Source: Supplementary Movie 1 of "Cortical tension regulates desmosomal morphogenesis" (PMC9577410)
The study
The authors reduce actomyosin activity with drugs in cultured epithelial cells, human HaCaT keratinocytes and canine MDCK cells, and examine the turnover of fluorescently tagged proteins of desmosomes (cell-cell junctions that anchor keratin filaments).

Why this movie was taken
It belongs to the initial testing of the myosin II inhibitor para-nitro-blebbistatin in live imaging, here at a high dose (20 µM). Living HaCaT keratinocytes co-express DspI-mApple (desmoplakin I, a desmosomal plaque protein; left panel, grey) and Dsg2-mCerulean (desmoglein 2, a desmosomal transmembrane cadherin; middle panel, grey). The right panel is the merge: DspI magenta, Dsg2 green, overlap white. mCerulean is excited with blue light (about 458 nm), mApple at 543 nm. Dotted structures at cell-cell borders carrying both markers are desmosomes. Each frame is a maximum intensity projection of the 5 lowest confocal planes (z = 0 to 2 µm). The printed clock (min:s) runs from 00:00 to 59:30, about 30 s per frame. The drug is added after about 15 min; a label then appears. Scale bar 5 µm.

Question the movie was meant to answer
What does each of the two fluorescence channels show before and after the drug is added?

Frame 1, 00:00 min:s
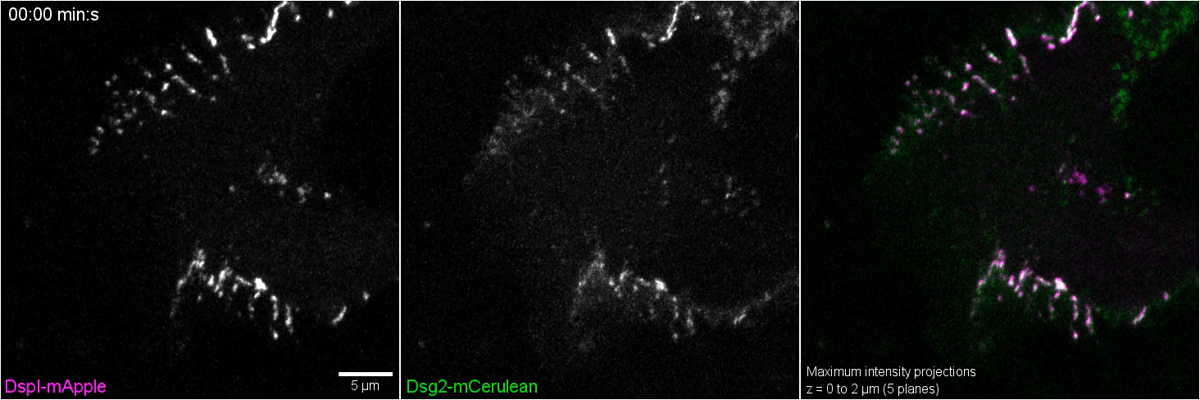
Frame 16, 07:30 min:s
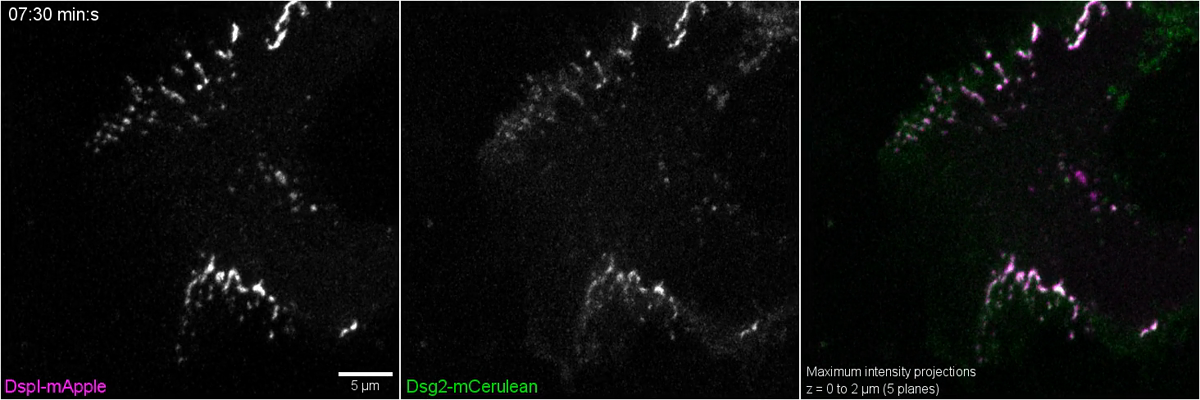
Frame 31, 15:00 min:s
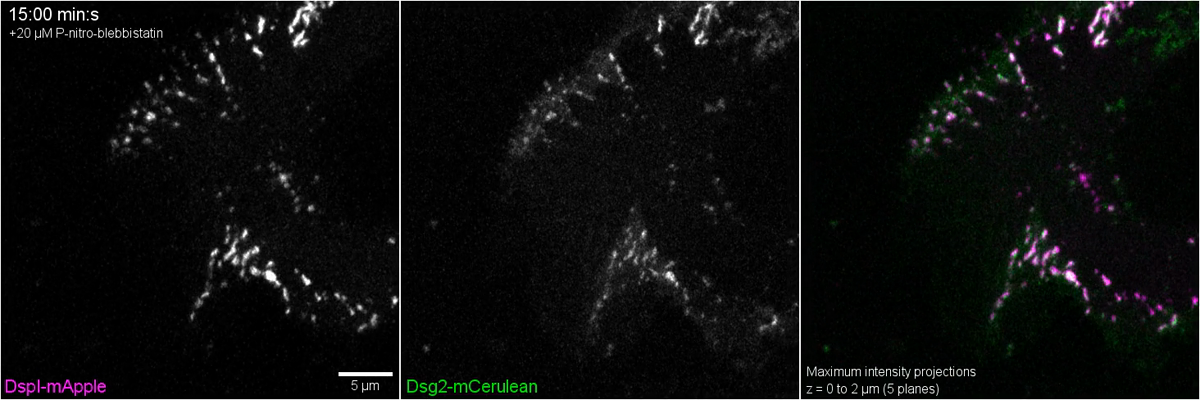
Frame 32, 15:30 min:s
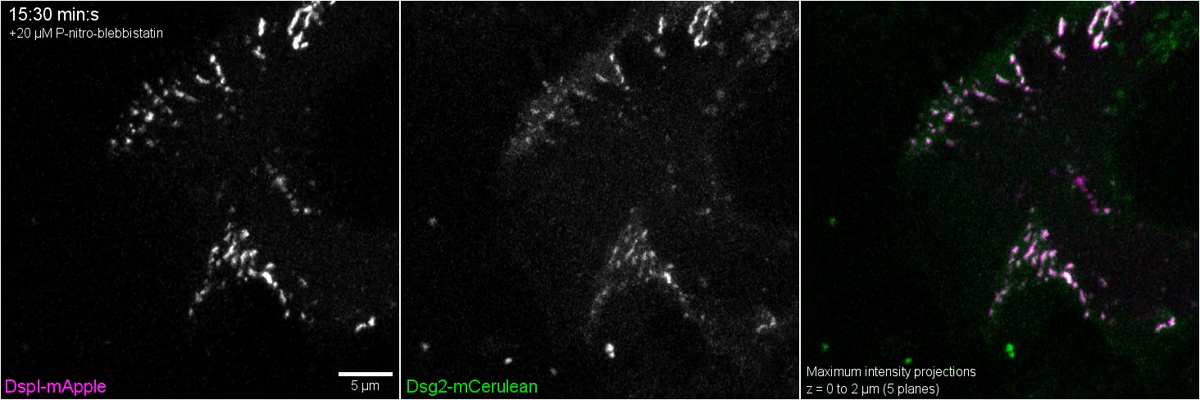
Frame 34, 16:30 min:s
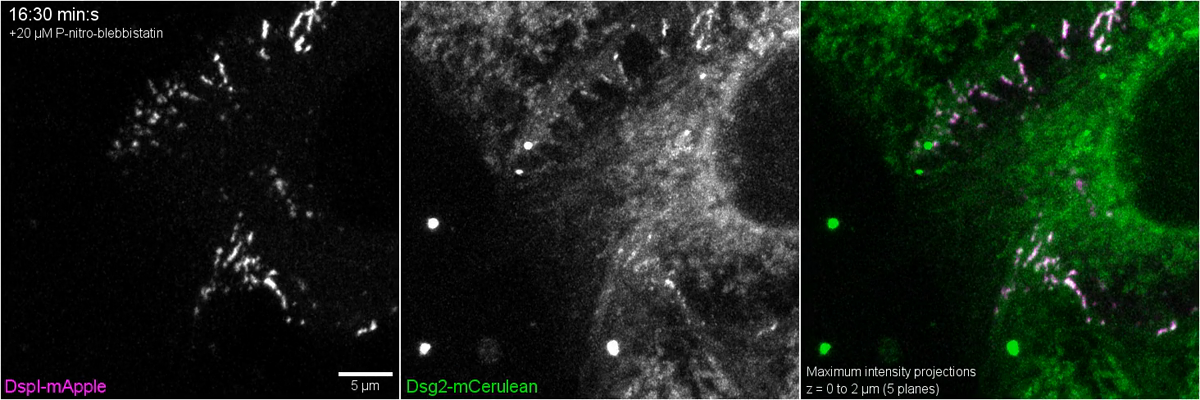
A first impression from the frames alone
The desmosome ladder looks like a return to an earlier order, not a new state. Seen: at 00:00-05:00 the upper border already has slender, roughly parallel DspI bars crossing it. Between about 06:30 and 20:00 its outer part looks more like scattered dots and short fragments, and after about 22:00 parallel bars re-form and then hold to the end. Inference: plaques may switch between linear and dotted arrangements on a tens-of-minutes scale, guided by a persistent template such as keratin bundles or membrane folds, with the drug perhaps fixing the ordered state rather than creating it. My summary emphasised alignment after drug; this earlier order weakens a simple drug explanation.

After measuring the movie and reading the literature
Late junction ladder is not simply a return
On one cell border, part of the neat ladder of cell junctions seen late under the drug formed from a stretch that had been scattered dots at the start. A neighbouring stretch did partly lose and regain its order, so the ladder is not simply a return to the opening pattern.

Limits first: this is one border of one cell. There is no vehicle recording, no keratin or actin label, and single plaques were not tracked, so causes are untested.

The first reader saw bars of desmoplakin, then dots, then bars again, and suggested a return to an earlier order. The sequence is partly real. Order along the whole border falls from about 0.25 to 0.13 just after drug addition, then climbs to 0.37-0.38, holding from about 32 min. Puncta stay equally sharp, and blurring or dimming late frames does not bring their order down to the dip.

'Return' is too simple. The late ladder is more ordered than the early border by the main measure, although an object-based measure makes them nearly equal. It is also partly different material. A drift-corrected kymograph shows the row of plaques moving inward at up to 0.3 um/min before drug, reversing at 18-23 min, moving inward again, and almost stopping by 40 min. Four stretches of border were followed back from the late ladder. One was clearly unordered before (0.13-0.16, later 0.40-0.42), and one weakly so (0.07-0.13, later 0.17-0.20). One lost and regained order (0.23-0.27, 0.18, 0.41), as the reader proposed. The outermost never became ordered, and its early track is unreliable. The count is thus two of four for new order and one of four for partial return.

The reader's caution about the drug has some support. In Movie 3, the one comparable movie, a ladder grows from dots before 4 uM drug, with no jump afterwards. The dip-and-return does not repeat there, and border movement pauses and resumes under drug. Lasting arrest by myosin inhibition is therefore not shown, and in the main movie order began rising while the border was still moving.

My reading, at 0.55, is that plaques from near the free edge are carried inward on a deforming overlap zone and some line up as it widens and comes to rest. A template fixed to the dish is unlikely; keratin moving with the cell remains possible.

The source paper uses this movie for drug autofluorescence; I found no account of layout or flow in the parts read. I viewed Figures 1, 3, 4 and 9, but not Figures 2, 5-8 or the S1-S3 images. Moch et al. 2019, opened in passages, already describe desmosomes fusing and intercalating with merging keratin filaments in these cells, and discuss coordinated motion of aligned desmosomes. What is left as new is a single case linking rising order to fading border motion.

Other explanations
1. Reversible dot/line switching on a persistent template (first reader), 0.2. For: 1 of 4 windows partly loses and regains order, the zone 4-10 um from the tip dips and recovers, and the object measure gives nearly equal early and late order. Against: 2 of 4 windows were never clearly ordered before, and the rungs travel micrometres, so a template fixed to the dish is unlikely. A keratin or membrane template moving with the cell is untested.
2. Drug creates the ladder, 0.2. For: the plateau comes only after drug and exceeds any pre-drug period. Against: 1 of 1 comparison movie builds a ladder before drug, bars exist here at the start, and the plateau is 15 min late.
3. Focus, noise, bleaching or display, 0.05. Constant puncta width and degradation controls speak against it. No separate z planes are available.
4. Phototoxicity, medium addition or a spontaneous pause as the cause of the near-stop; not exclusive of the main account, jointly about 0.6 for cause. In Movie 3 movement paused and resumed under 4 uM (kymograph pattern; not drift-corrected, and the um scale printed there is wrong). So pauses occur without a lasting stop, and myosin inhibition at that dose did not stop movement.

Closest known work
Nearest opened: PMC7010626 (Moch 2019; passages). Same cell line and colony edge. Nascent DspI clusters form at peripheral borders; radial desmosome-anchored keratin filaments merge while their desmosomes fuse or intercalate; coordinated motility of aligned desmosomes is cited; local strain is proposed as the guide. Differs: no myosin drug, orientation score or near-stop of flow in the passages read.
PMC9577410 (source, opened): lower plaque-protein turnover under myosin inhibition; no layout.
Search abstracts only, not opened: PMC7067805 (inward keratin flow in migrating keratinocytes) and PMC7924876 (radial keratin after actin/tubulin disruption).
Left as new: one border in which desmosome orientation dips, then exceeds its earlier level as border motion dies away under 20 uM drug. My searches found no such report (open literature only).

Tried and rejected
Fixed-ROI object length and global coherency: bars enter and leave the ROI, so moving windows were used; its closer early/late match is reported. Outer/inner split: outer result flips with the cut. Patch phase correlation: accumulates error, hint only. Defocus and noise simulation: does not produce the dip. Dish-fixed template: unlikely from the kymograph. First velocity/order run was repeated with smoother tracking; both reported. Movie 3 speeds discarded for a misread scale bar and no drift correction. 'Mostly new material' (first draft) narrowed, because only 2 of 4 windows support it.

